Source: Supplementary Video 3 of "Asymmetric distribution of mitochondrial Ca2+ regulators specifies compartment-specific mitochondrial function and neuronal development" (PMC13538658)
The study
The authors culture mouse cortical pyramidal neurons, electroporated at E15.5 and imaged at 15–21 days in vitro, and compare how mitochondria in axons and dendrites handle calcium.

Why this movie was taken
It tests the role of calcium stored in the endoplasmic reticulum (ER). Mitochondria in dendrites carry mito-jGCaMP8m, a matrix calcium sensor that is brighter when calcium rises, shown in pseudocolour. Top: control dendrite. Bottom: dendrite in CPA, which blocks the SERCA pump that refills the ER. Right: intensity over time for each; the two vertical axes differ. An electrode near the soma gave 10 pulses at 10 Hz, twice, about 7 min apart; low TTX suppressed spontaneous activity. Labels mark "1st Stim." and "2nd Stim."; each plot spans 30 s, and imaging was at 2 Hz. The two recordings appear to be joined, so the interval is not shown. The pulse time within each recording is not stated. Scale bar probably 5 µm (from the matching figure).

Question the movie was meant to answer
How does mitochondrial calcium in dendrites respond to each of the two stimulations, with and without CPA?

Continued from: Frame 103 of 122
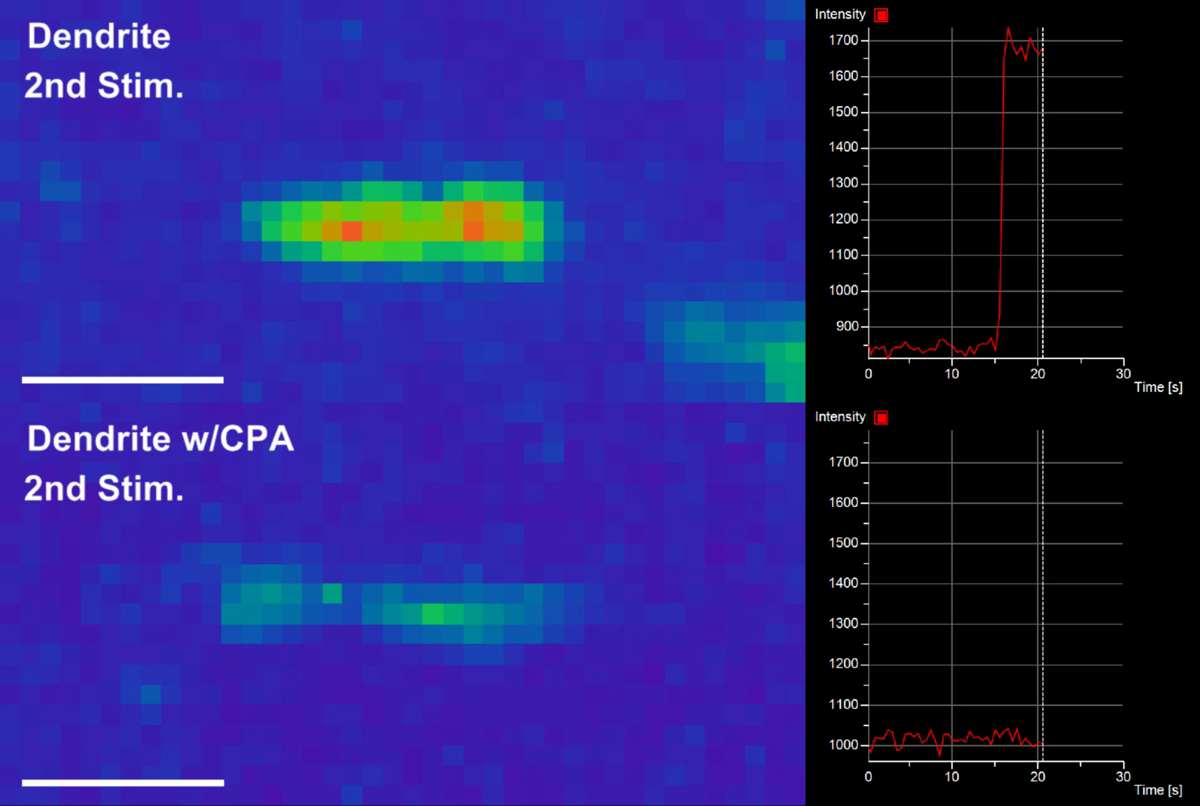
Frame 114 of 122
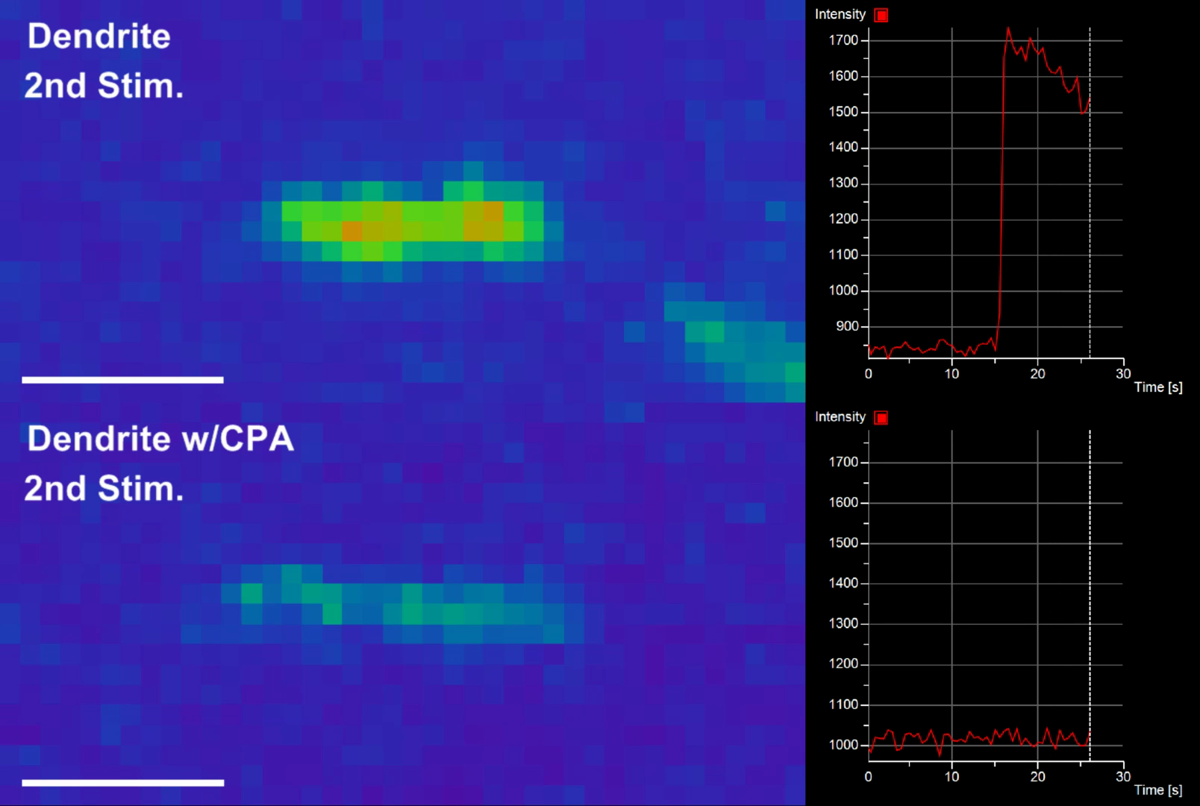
Mitochondria in the control dendrite are now exporting calcium, while those under CPA remain at rest. Control mito-jGCaMP8m steps down from about 1680 to 1500–1540 by 26 s, giving up roughly a fifth to a quarter of its gain within about 10 s of the train. At this point in the first trial the loss was closer to a tenth. Both bright segments dim together, so the matrix seems to empty along the whole row rather than from one end.

Export now clearly outruns entry. The row keeps the same width throughout, so focus drift is an unlikely cause of the fall, although bleaching could add a little. Whether export is really faster than after the first train is less certain, because the row was coming into focus during that recording, which would have hidden part of the loss. Smaller residual cytosolic calcium this time would also fit.

The CPA signal still wavers around 1000–1040, so even slow, late uptake has not appeared. This strengthens the contrast with its own first response, but does not separate an empty ER from failed spiking, reduced channel entry or lost mitochondrial potential.

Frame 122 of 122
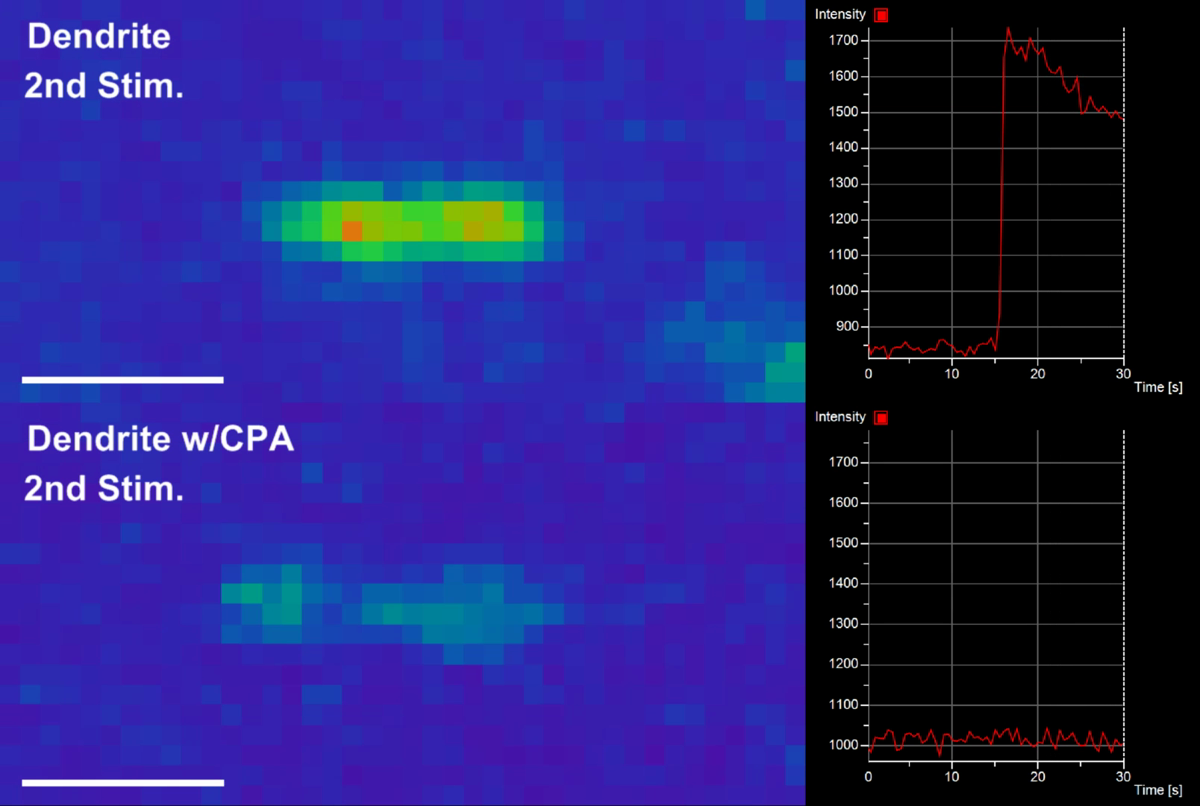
Mitochondria in the control dendrite are still exporting calcium, but more slowly, while those under CPA end the trial without ever responding to the second train. Control mito-jGCaMP8m eases from about 1540 to near 1480, keeping roughly 70–75% of its gain, against about 85% at the end of the first trial. The neighbouring mitochondrion also dims, and since the main row keeps its width, this fits export there too rather than a focus shift.

The CPA signal stays around 985–1045 for nearly 14 s after the train, so uptake is absent rather than late.

Across both trials, control mitochondria load fully twice and CPA mitochondria only once. The likeliest reading is that uptake here needs ER release, and the first train spent a store that could not refill without SERCA. In a companion movie, dendrites overexpressing MICU1 or MICU2, which regulate MCU, still respond to the second train under CPA while another plain CPA dendrite does not. That suggests the train still delivers some calcium, but too little for the native uniporter. With one dendrite each here and no cytosolic calcium, ER calcium or voltage readout, failed spiking, weaker channel entry or mitochondrial depolarisation cannot be excluded in this cell.

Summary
Spikes invading a dendrite raise cytosolic calcium, from membrane channels and possibly ER release. MCU carries it into the mitochondrial matrix, and slower export empties it; the exporter is open, since this study reports that NCLX knockdown leaves dendritic release unaffected. Mitochondria in both dendrites rested for about 15 s, then loaded within 1–2 s of the first train. Mito-jGCaMP8m rose from about 860 to 1630 in control and from 1000 to 1720 under CPA. Later highs neared 1745 and 1780, the control's probably because its row came into better focus. Both kept roughly 85% of their gain at 30 s. Both had returned to baseline by the second recording, so the matrix emptied during the unshown gap of about 7 min even with SERCA blocked. At the second train, again near 15 s, control mitochondria loaded to about 1735 within 1.5 s, then fell to about 1480 by 30 s. CPA mitochondria stayed around 985–1045 throughout. Probably, the first train under CPA drew on remaining ER calcium that SERCA could not replace.

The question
Control mitochondria respond fully to both trains; CPA mitochondria respond fully to the first and not detectably to the second, with a mean change under 2% of the first gain. The movie answers this clearly for these two dendrites: frames 32–36 and 50 show both first responses, frames 62–92 the recovered baselines, and frames 94–122 the control response beside CPA silence. It only partly answers why. Loss of ER calcium is the likeliest reading, and it replaces my early view that SERCA was not needed. Companion movies support it: a second CPA dendrite is also silent at its second train, while an axon under CPA responds both times. Failed spiking, reduced channel entry or lost mitochondrial potential remain possible in this cell, because neither ER calcium, cytosolic calcium nor voltage was recorded, and each condition shows one dendrite.

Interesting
First, CPA uptake goes from full to undetectable rather than shrinking. This could mean dendritic MCU needs a threshold of local calcium that only ER release supplies. In a companion movie, dendrites overexpressing MICU1 or MICU2 do respond to the second train under CPA, so some calcium still arrives and the uniporter's sensitivity decides whether it is used. From other work, MICU1–MICU2 pairs set a higher threshold for uptake than MICU1 alone (PMC7055370). The pattern is clear here, the cause uncertain. Deliver graded, repeated trains in CPA while imaging ER and cytosolic calcium, and block ryanodine or IP3 receptors separately.

Second, control mitochondria keep 70–75% of their gain after the second train against 85% after the first. The second loss is probably real, since the row's width stays steady. The difference is doubtful, because sharpening focus in the first recording would have masked loss, and control dendrites in companion movies keep about 60–75% at this time after one train. Repeat with a calcium-insensitive matrix marker, and test exporters other than NCLX, such as TMEM65.

Third, CPA leaves the resting matrix signal steady and permits full recovery over minutes. ER leak may be too slow or too far from MCU to load mitochondria. The steadiness is fairly certain within these recordings, but CPA's start was not seen. Image ER, cytosol and matrix together through CPA addition.

